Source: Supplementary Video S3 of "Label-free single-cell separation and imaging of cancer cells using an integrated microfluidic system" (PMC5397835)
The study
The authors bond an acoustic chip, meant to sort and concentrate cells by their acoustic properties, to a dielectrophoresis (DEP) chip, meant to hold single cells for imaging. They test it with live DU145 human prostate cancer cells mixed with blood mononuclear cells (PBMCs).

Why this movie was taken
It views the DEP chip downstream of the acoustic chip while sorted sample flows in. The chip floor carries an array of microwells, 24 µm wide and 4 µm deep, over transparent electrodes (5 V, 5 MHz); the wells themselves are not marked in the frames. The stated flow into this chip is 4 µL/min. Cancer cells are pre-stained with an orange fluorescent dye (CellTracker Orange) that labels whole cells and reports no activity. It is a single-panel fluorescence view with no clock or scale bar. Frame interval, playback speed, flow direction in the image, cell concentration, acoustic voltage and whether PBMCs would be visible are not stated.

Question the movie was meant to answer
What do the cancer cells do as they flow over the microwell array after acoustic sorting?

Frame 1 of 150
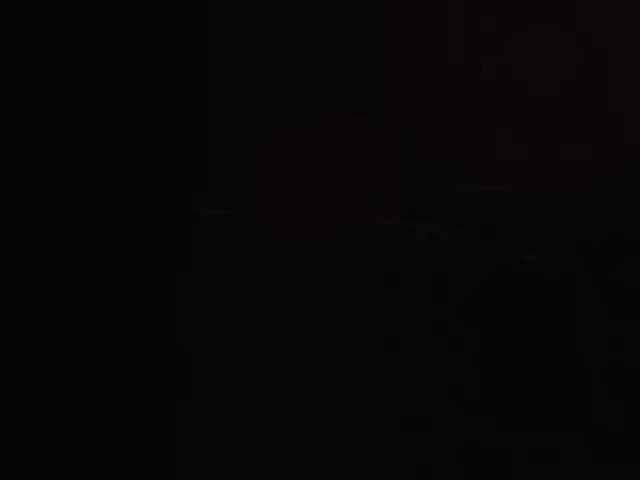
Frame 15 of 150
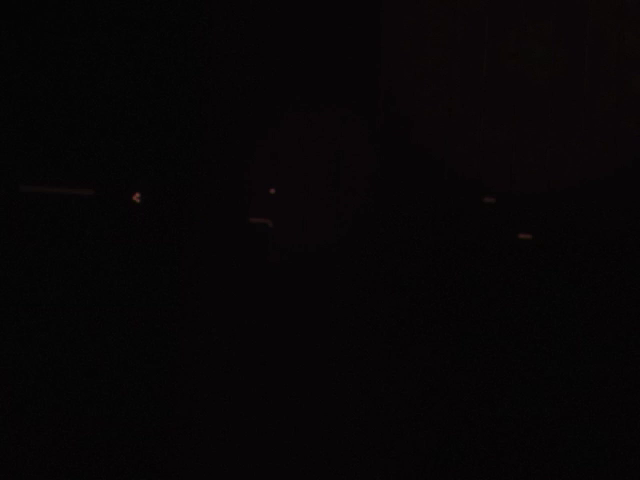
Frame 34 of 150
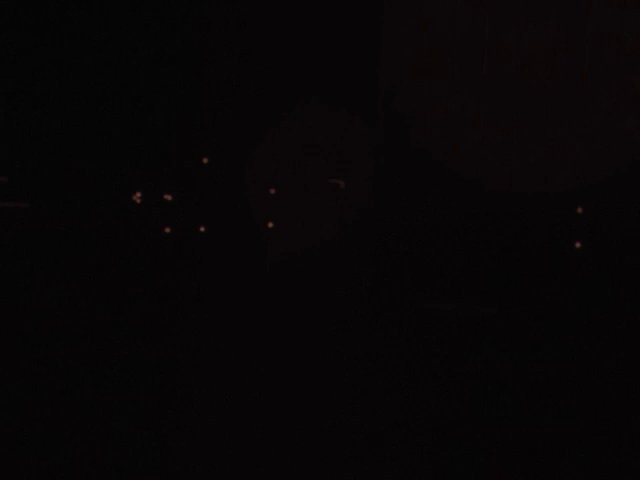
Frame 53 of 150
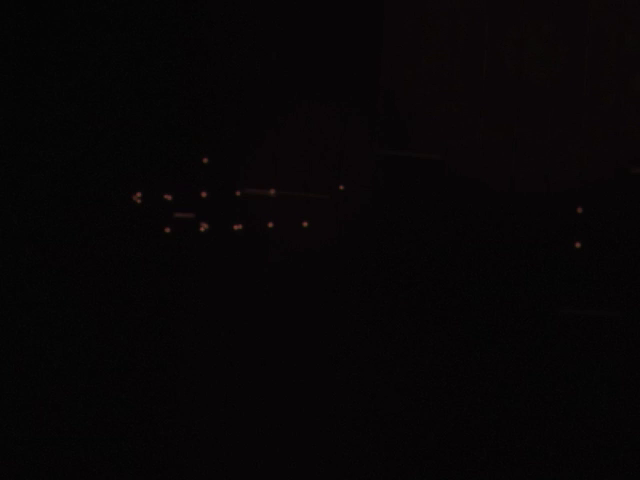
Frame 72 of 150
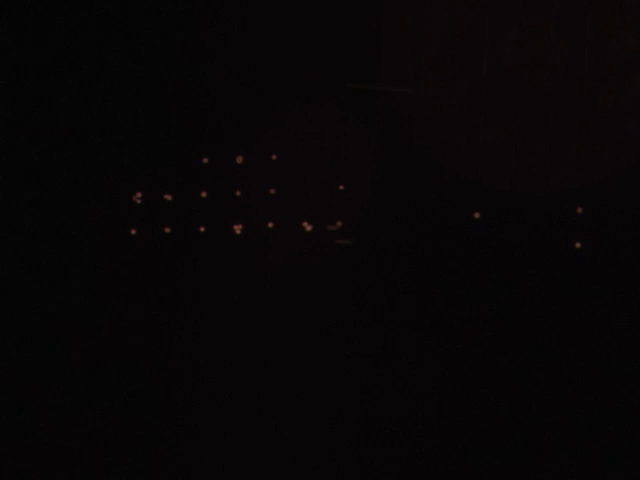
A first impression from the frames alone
One whole column of array positions never holds a cell, although most downstream cells must cross it. Seen: held cells are spaced at one near-constant pitch, but the gap after the last cell of the middle and lower rows is two pitches. No cell is resting at the missing column in any row in any frame shown. The columns on both sides fill. About 14 sites beyond it are occupied by frame 150, and creeping overflow cells, the side-by-side pair and the loose cluster all cross it. The notes explained skipped empty sites by off-centre paths. Inference: wells may be missing or blocked there, or the electrode or field may be interrupted. Off-centre paths and chance remain possible. If the column is defective, it is an accidental internal control for whether a well is needed for braking and capture.

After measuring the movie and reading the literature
Empty well column seems intact; slow cells missed
One column of microwells stays empty throughout the movie, but faint background contrast shows wells in it, some passing cells slow there about as often as at other columns, and none of the eight slow passes came close enough to an empty well for capture to be likely.

Cancer cells stream left to right over a square array of small wells that pull them in electrically. Two rows fill, skip one column, then fill again. The first reader asked whether the wells or field are broken there.

First, what could not be tested: no slow cell passed centrally over an empty well of this column (0 of 8 passes), so whether those wells can hold a cell is unknown. The movie has no brightfield or electrical map and no companion movie.

The gap is real. A lattice fitted to the cells leaves one empty column between the filled groups; none of its six tested sites holds a cell in 150 frames. 'Whole column' is too strong: the lowest occupied row is empty at all ten upstream columns too. The telling part is one skipped well in the middle row, and more weakly its neighbour above.

A column-wide defect is not supported. Averaging the frames shows faint dark wells at 6 of 6 lower sites of the column, with normal contrast, like those in the paper's Fig. 4B. Fig. 5, made from this movie, rings wells there. Cells also respond: 3 of 12 streaks crossing the column were clearly shortened, against 17 of 78 at other columns and 0 of 56 between columns. These three lay beside the middle and lower wells. Nine of 12 were not clearly slowed, including all 3 beside the upper well, and an earlier column-median test was inconclusive.

Why no capture? Elsewhere, slow cells approaching an empty well within 6 pixels were caught in 21 of 27 passes, and further out in 4 of 32. The eight slow passes here were all 8 to 15 pixels off-centre. Three faster passes came within 6 pixels and none was caught; elsewhere such passes succeed in 7 of 45. Speed and offset therefore account for the gap without a fault. That the tilt of the flow and the filled well upstream produced those offsets is inference.

Against this reading, one medium-speed cell missed the middle well by 4 pixels and was caught at the next. The lack of close passes has nominal p=0.008, though the column was picked for being empty. The wells in the filled rows are hidden by glare and compression, so one or two weak wells remain possible, at about 10%.

Unfilled wells are ordinary: in an earlier version of this device only a third held a single cell. The column is not a control for whether wells are needed for braking. What is left is a count, from one movie, of how steeply capture falls with sideways offset.

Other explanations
1) Wells absent or blocked along the whole column (about 2%). For: 0 sites filled. Against: wells seen at 6 of 6 lower sites; slowing in rows 0 and +1; the authors' Fig. 5 rings, which look hand-placed and are weak. 
2) Electrode or field interrupted along the whole column (about 3%). For: no capture; 9 of 12 streaks not slowed. Against: 3 of 12 slowed versus 17 of 78 elsewhere and 0 of 56 between columns. No electrical measurement exists. 
3) One or two weak or blocked wells, in row 0 and/or row -1 (about 10%). For: the 4-px miss at row 0; 0 of 3 slowed beside row -1. Against: 2 streaks slowed beside row 0. No slow central pass tested either, so not excluded. 
4) Display or compression hiding a resting cell (<1%). Streaks are visible there and site brightness stays at background.

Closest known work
PMC4641639 (opened in part) is nearest: an earlier electroactive microwell device; 33% of wells held a single cell, 39% of introduced DU145/U937 cells trapped, with a per-well occupancy map. Same: unfilled wells are normal. Differs: higher voltage, no tracks or offset analysis in the parts read. 
PMC5397835 (opened, source): same movie; capture against flow rate; rings in this column. 
PMC7019789 (passages read): same well type with PC3 cells; trapping against flow and buffer. 
PMC4480363 (word search only, no matching passage). PMC7518267 (abstract only): sieved wells, different mechanism. 
Left as new: only the counts of capture against offset and speed in this one movie (21/27 versus 4/32), a measurement of expected behaviour.

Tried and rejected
Column-median streak length: weak and inconclusive (0.95 at col 1); replaced by linked before/over/after comparison with a between-column control. Unlinked crossings: mixed in compression residue from early frames and haloes of held cells, including apparent near-central passes at frames 9-13; replaced by linked tracks from frame 14 on. Pooled capture rate without offset or speed made the gap look less likely by chance; splitting by both was needed. Repeated frames: no identical consecutive frames. Off-centre passing as the result of flow tilt and a filled upstream well: plausible, not tested.

